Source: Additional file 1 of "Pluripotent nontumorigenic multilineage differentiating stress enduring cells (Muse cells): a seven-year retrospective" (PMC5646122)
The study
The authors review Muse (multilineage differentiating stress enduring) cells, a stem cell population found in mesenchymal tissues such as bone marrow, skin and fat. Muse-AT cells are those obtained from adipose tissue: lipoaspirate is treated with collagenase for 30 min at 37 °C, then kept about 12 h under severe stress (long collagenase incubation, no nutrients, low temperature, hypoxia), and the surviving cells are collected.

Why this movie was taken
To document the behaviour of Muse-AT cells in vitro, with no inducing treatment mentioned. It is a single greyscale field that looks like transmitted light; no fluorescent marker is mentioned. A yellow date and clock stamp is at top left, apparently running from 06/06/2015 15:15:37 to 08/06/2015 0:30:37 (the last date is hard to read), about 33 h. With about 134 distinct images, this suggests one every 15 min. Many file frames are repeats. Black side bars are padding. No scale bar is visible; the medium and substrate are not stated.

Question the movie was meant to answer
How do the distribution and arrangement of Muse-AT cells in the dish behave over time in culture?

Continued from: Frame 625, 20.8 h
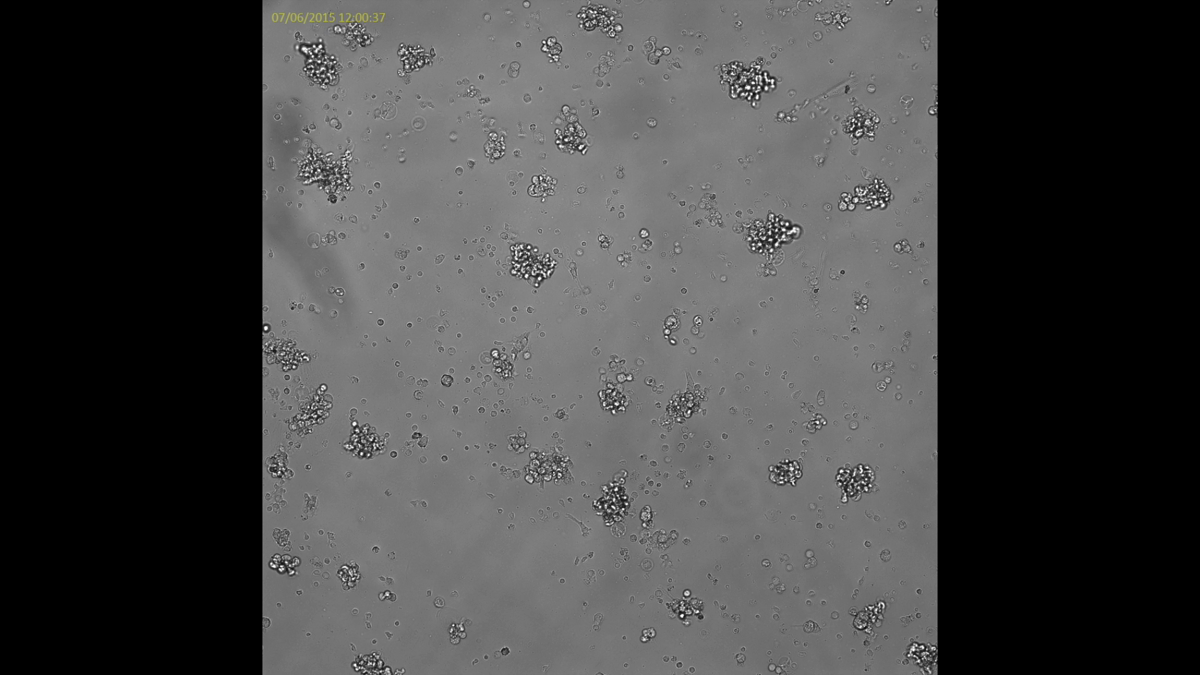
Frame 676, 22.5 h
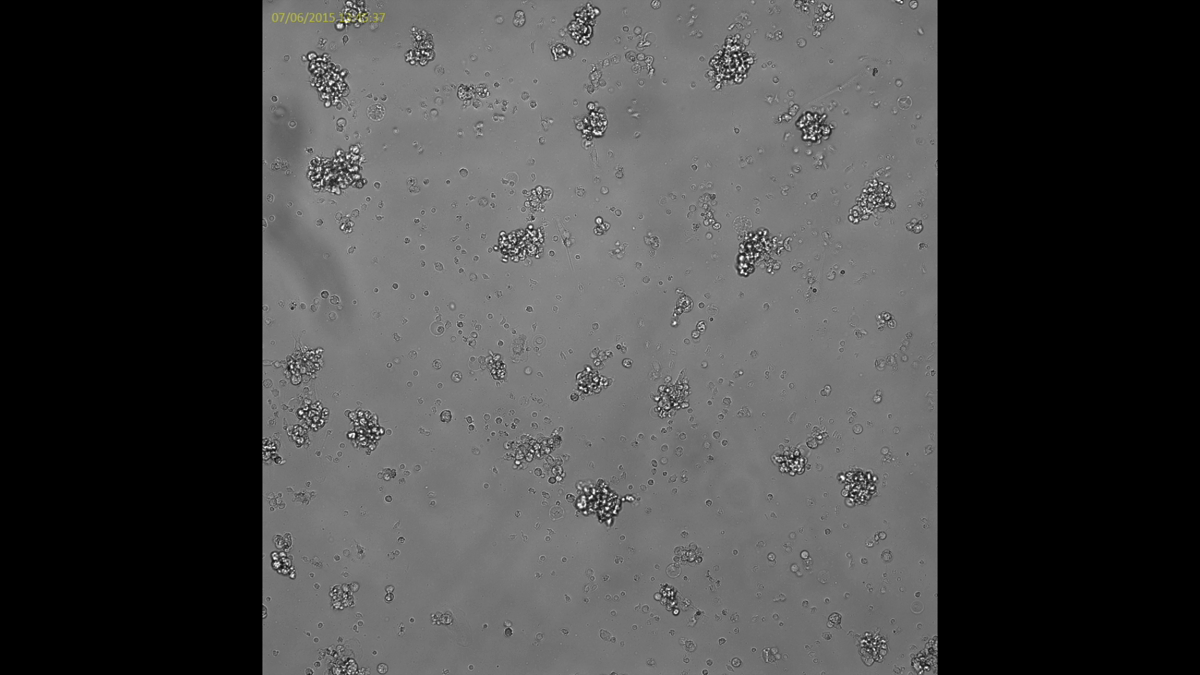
The clusters now remodel and travel more than they grow. I see no clear fusion between large masses, so coarsening has slowed, at least over this interval. Smaller captures continue: the lower central band takes in a small group by about 21.6 h, and a dark round cell ends against the left-hand cluster of the central pair. The lower central mass swings sideways by 21.0 h, rounds up by 22.2 h, then widens again without joining the band. Such cycles suggest changing actomyosin pulls on renewable cell-cell contacts.

Two places show probable drivers. The spindle beside the cluster left of the upper centre elongates strongly by 21.9 h, and the cluster above it trails a thin process by 22.5 h. At the upper right, a cluster stays nearly still until 22.2 h, then shifts to the end of the broad flat cell's long edge. That cell may be pulling it in, but hidden crawlers could carry it. I see no clear division.

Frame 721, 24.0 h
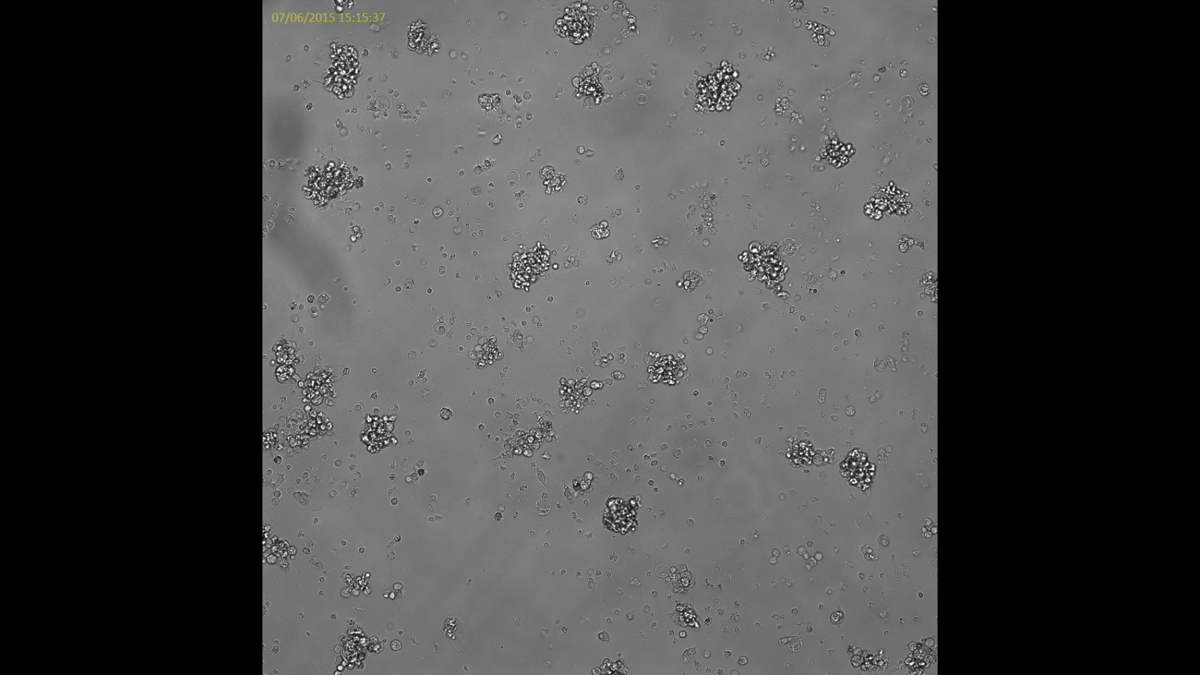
The clusters resume local capture while attached cells keep changing their shape and path. Right of centre, the compact mass takes in the loose group beside it by 22.7 h and contracts into a rounder aggregate by 24.0 h. At the top, a small group disappears next to an enlarging cluster, probably absorbed. The band near the centre does the reverse, losing a small group from its lower edge by 23.0 h, while the mass below it rounds up and moves away.

The right-hand cluster of the central pair shows a likely driver: thin processes project from its upper side at 22.5 h, and it then travels that way and tightens. That fits protrusions gripping the substrate, then actomyosin contraction. At the upper right, the cluster leaves the broad flat cell's edge by 23.0 h, which weakens my suggestion that this cell was reeling it in and favours hidden crawlers.

At the lower right, a round cell and a paler body touching it become an evenly matched pair by 23.8 h. The paler body was already there at 22.5 h, so a second cell settling against the first is as likely as the end of a division. I see no clear division.

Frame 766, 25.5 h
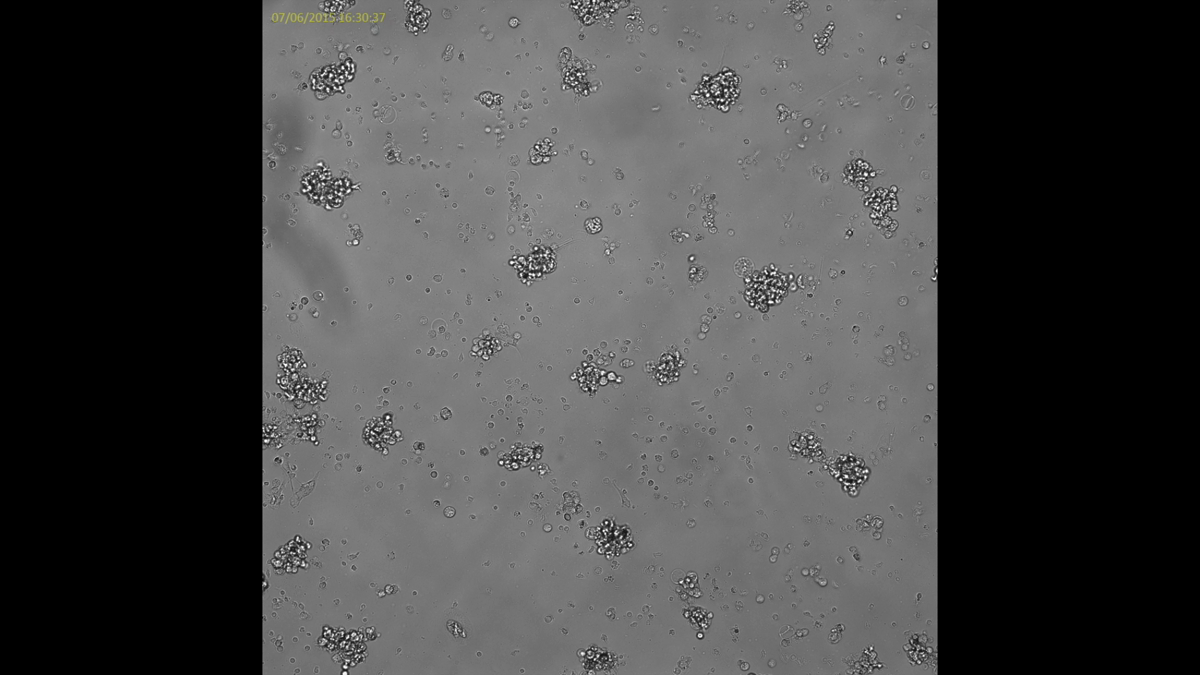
The clusters resume capture and joining, while more of their likely drivers come into view. At the bottom left, the larger mass absorbs a small group by 24.5 h, stretches at 24.7 h and widens by 25.2 h. Near the left edge, two neighbours form one L-shaped mass by 24.7 h, so their contacts outlast the pulling, at least so far. At the top, by contrast, a compact cluster loosens, reaches the one below by 24.7 h and withdraws by 25.0 h, another brief contact. Pairs at the upper right and lower right draw close, their outcome undecided.

A very thin spindle becomes visible in bare ground above the lower central mass at 24.5 h, then shortens and thickens by 25.2 h, probably by actomyosin contraction as its tail retracts. Thin processes now extend from the clusters left of the upper centre and right of the upper centre, fitting crawlers embedded in both. I see no clear division. The clock reads about 25.2 h at the end.

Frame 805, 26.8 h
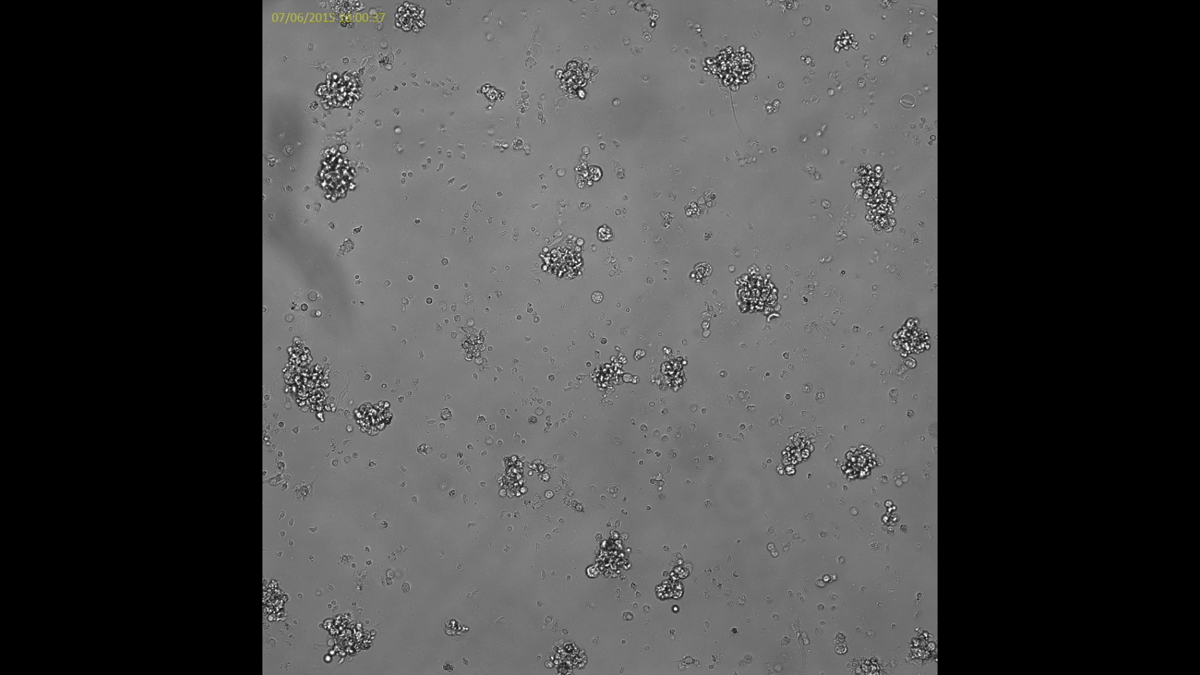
The clusters settle two undecided contacts in opposite ways, supporting the idea that lasting joins need adhesion to outpace traction. At the upper right, the pair becomes one elongated aggregate by 25.7 h and stays joined. At the lower right, the neighbours remain bridged until 25.9 h, then part by 26.1 h and tighten separately. The L-shaped mass near the left edge takes in a group below it by 25.7 h and holds together, confirming its earlier join.

The cluster right of the upper centre strengthens the case for embedded crawlers. Its thin process pointed toward the top at 25.5 h; the cluster then moves that way and ends trailing a long process behind. Probably a polarised cell grips ahead, contracts its actomyosin and is slow to release its tail. Left of centre, by contrast, a small cluster beside a spread cell loosens and shrinks, either shedding cells or flattening. I see no clear division.

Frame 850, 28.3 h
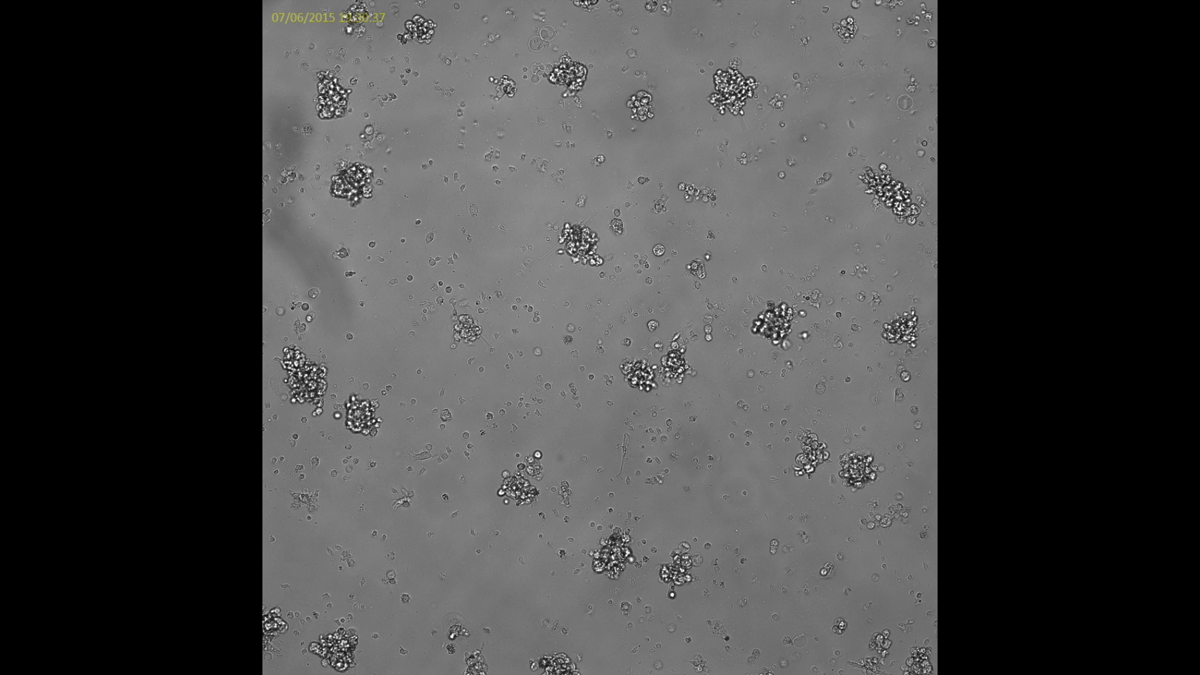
The clusters mostly keep reshaping and travelling, and an attached process may be guiding one of them. The cluster right of the upper centre now sits closer to where its long process ran, and the process has shrunk to a stub. I called it a trailing tail; it may instead be an adhesive tether that shortened and pulled the load back, perhaps by actomyosin contraction.

Left of centre, the small cluster that had loosened is compact again, with long, thin processes reaching onto bare ground. This favours spread cells holding it over permanent shedding. Above the centre, a small cluster loosens by 27.5 h, moves fastest up to 27.8 h and rounds up without joining a neighbour.

The central pair closes its gap by 27.8 h, but the two masses keep distinct outlines, so fusion remains undecided. The upper-right aggregate turns but stays joined, showing durable contacts. I see no clear division.

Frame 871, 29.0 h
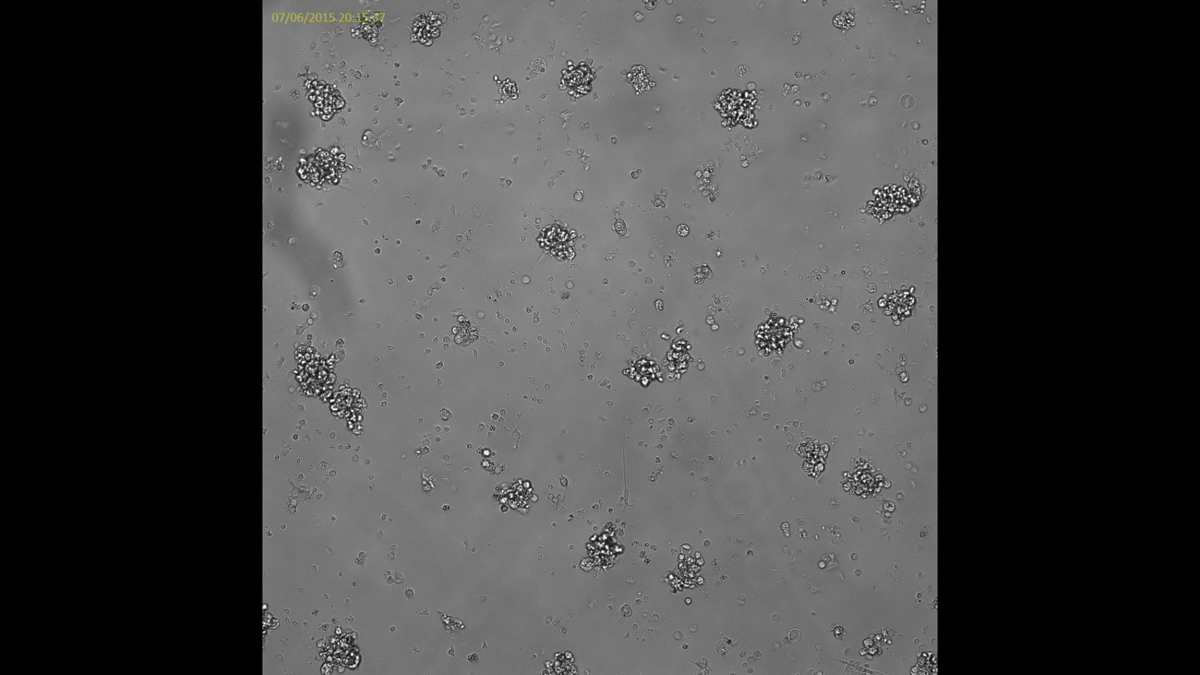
The clusters bring one contact together while undoing another, again as if adhesion competes with traction. Near the left edge, the enlarged mass and its neighbour converge and touch by 29.0 h, with the smaller one stretched along its free side; whether this join lasts is open. The central pair bridges into one elongated aggregate at 28.7 h but is separate again by 29.0 h, so that contact wasn't fusion.

The cluster right of the upper centre had a stub pointing down the field and now shifts that way, which favours the tether reading. Similarly, the cluster above the centre stretches, rounds up by 28.7 h and moves left, where thin processes reach out. The cluster at the upper left trails a process as it moves outward. Left of centre, however, a long process shortens while its cluster hardly moves, so some processes probably anchor or explore rather than haul. Below the central pair, a lone spindle advances, drawing out a long tail. I see no clear division.

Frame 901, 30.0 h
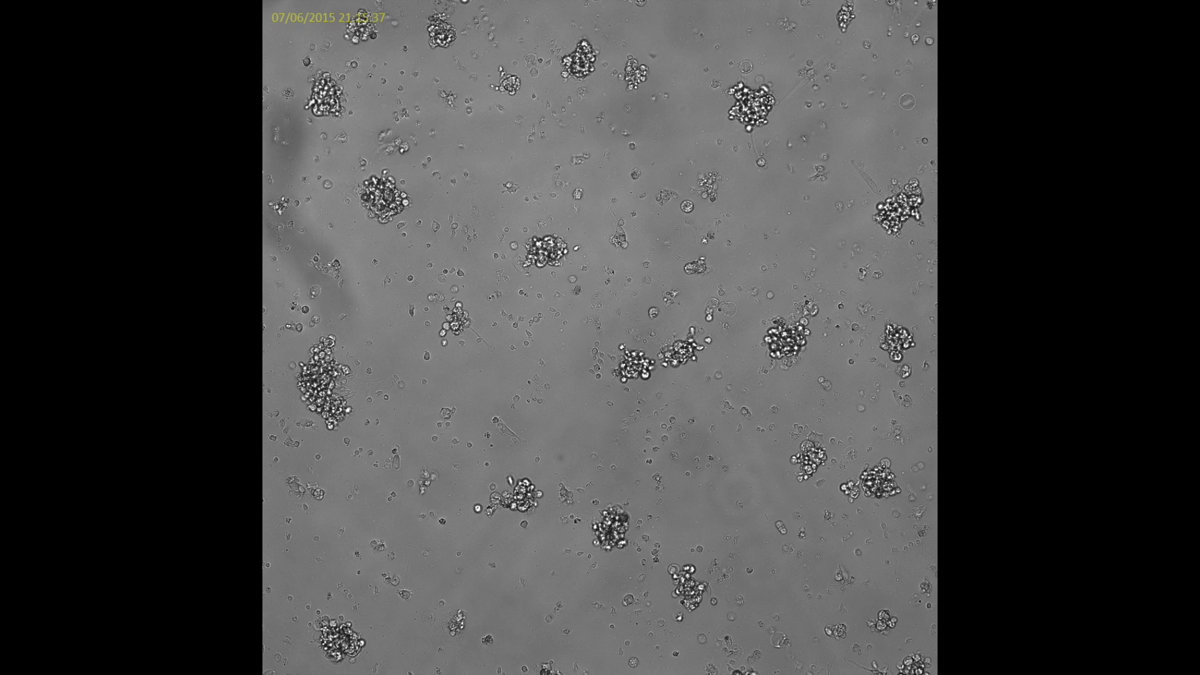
The clusters settle one open contact and show a stretch-then-jump movement. Near the left edge, the enlarged mass and its neighbour become one elongated aggregate by 29.6 h and stay joined to 30.0 h, so adhesion has outlasted traction there so far. The central pair stays close but distinct.

The cluster above that joined pair shifts little at first, lengthens by 29.8 h, then jumps inward by about five small-cell widths and rounds up by 30.0 h, toward the side where a thin process had projected. That fits tension building in the actomyosin of attached cells until rear adhesions give way, though the release itself isn't visible.

The cluster right of the upper centre moves down its tether by 29.3 h, then reverses by 30.0 h, leaving a thread below and another process reaching outward. This suggests cells pulling in opposing directions rather than one tether steering it. Left of centre, a small cluster becomes more compact while a long process trails from it. The lone spindle below the central pair reaches the lower central mass with its front process by 29.3 h and is gone by 29.5 h, so it has probably joined that mass; spread cells can evidently move into clusters as well as emerge from them. I see no clear division.

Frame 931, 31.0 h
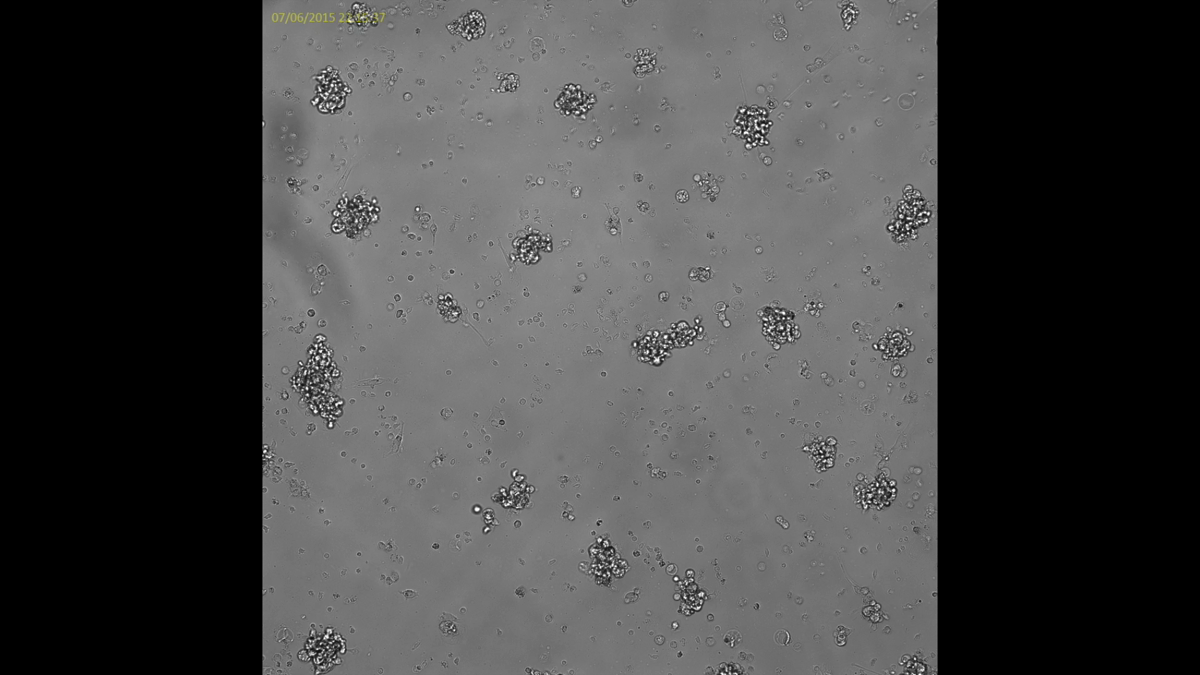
The clusters keep joining, shedding and reversing, and one now shows that a process is anchored. Left of centre, a small cluster loosens by 30.8 h, then tightens and moves away from its long process, whose far tip stays in place while the shaft lengthens. That fits a spread cell gripping the substrate through its tip, probably via integrin adhesions, while its body moves on.

The central pair rejoins into one elongated aggregate by 30.8 h and stays joined to 31.0 h, but an earlier bridge here broke, so fusion is still provisional. The joined mass near the left edge holds together. At the lower right, a cluster absorbs its small neighbour by 30.3 h.

The cluster that jumped inward at 30.0 h moves back outward by 30.5 h, so that jump wasn't sustained travel. The cluster right of the upper centre reverses too, now trailing a thread above it, consistent with competing traction. I see no clear division.

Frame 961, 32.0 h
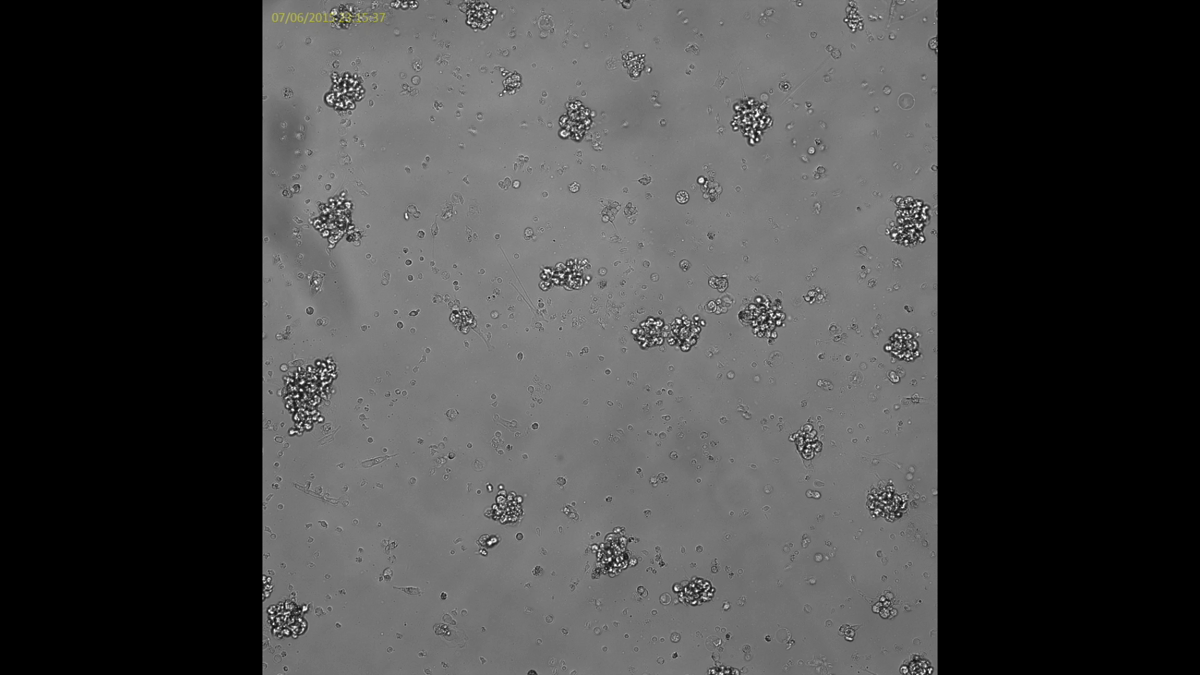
The clusters are still being pulled in changing directions, and one slides off attached cells. The larger cluster above and to the right of the small one left of centre swings through opposing diagonals until 31.6 h, rounds up, then moves quickly inward by 32.0 h and stretches. It uncovers two long, thin strands lying side by side on the ground it had covered, one with its upper tip roughly where a process showed at 31.0 h. The cell or cells they belong to probably anchored or restrained the cluster until contact gave way, while hidden crawlers pulled it clear.

The small cluster now moves back toward the still-fixed tip of its process, which shortens, as a contracting, integrin-anchored tether would do.

The central pair stays bridged until 31.8 h but forms two rounded masses by 32.0 h, so this join failed too. The joined mass near the left edge holds and shortens, showing firmer contacts. Several attached spindles lie in bare ground below it. I see no clear division.

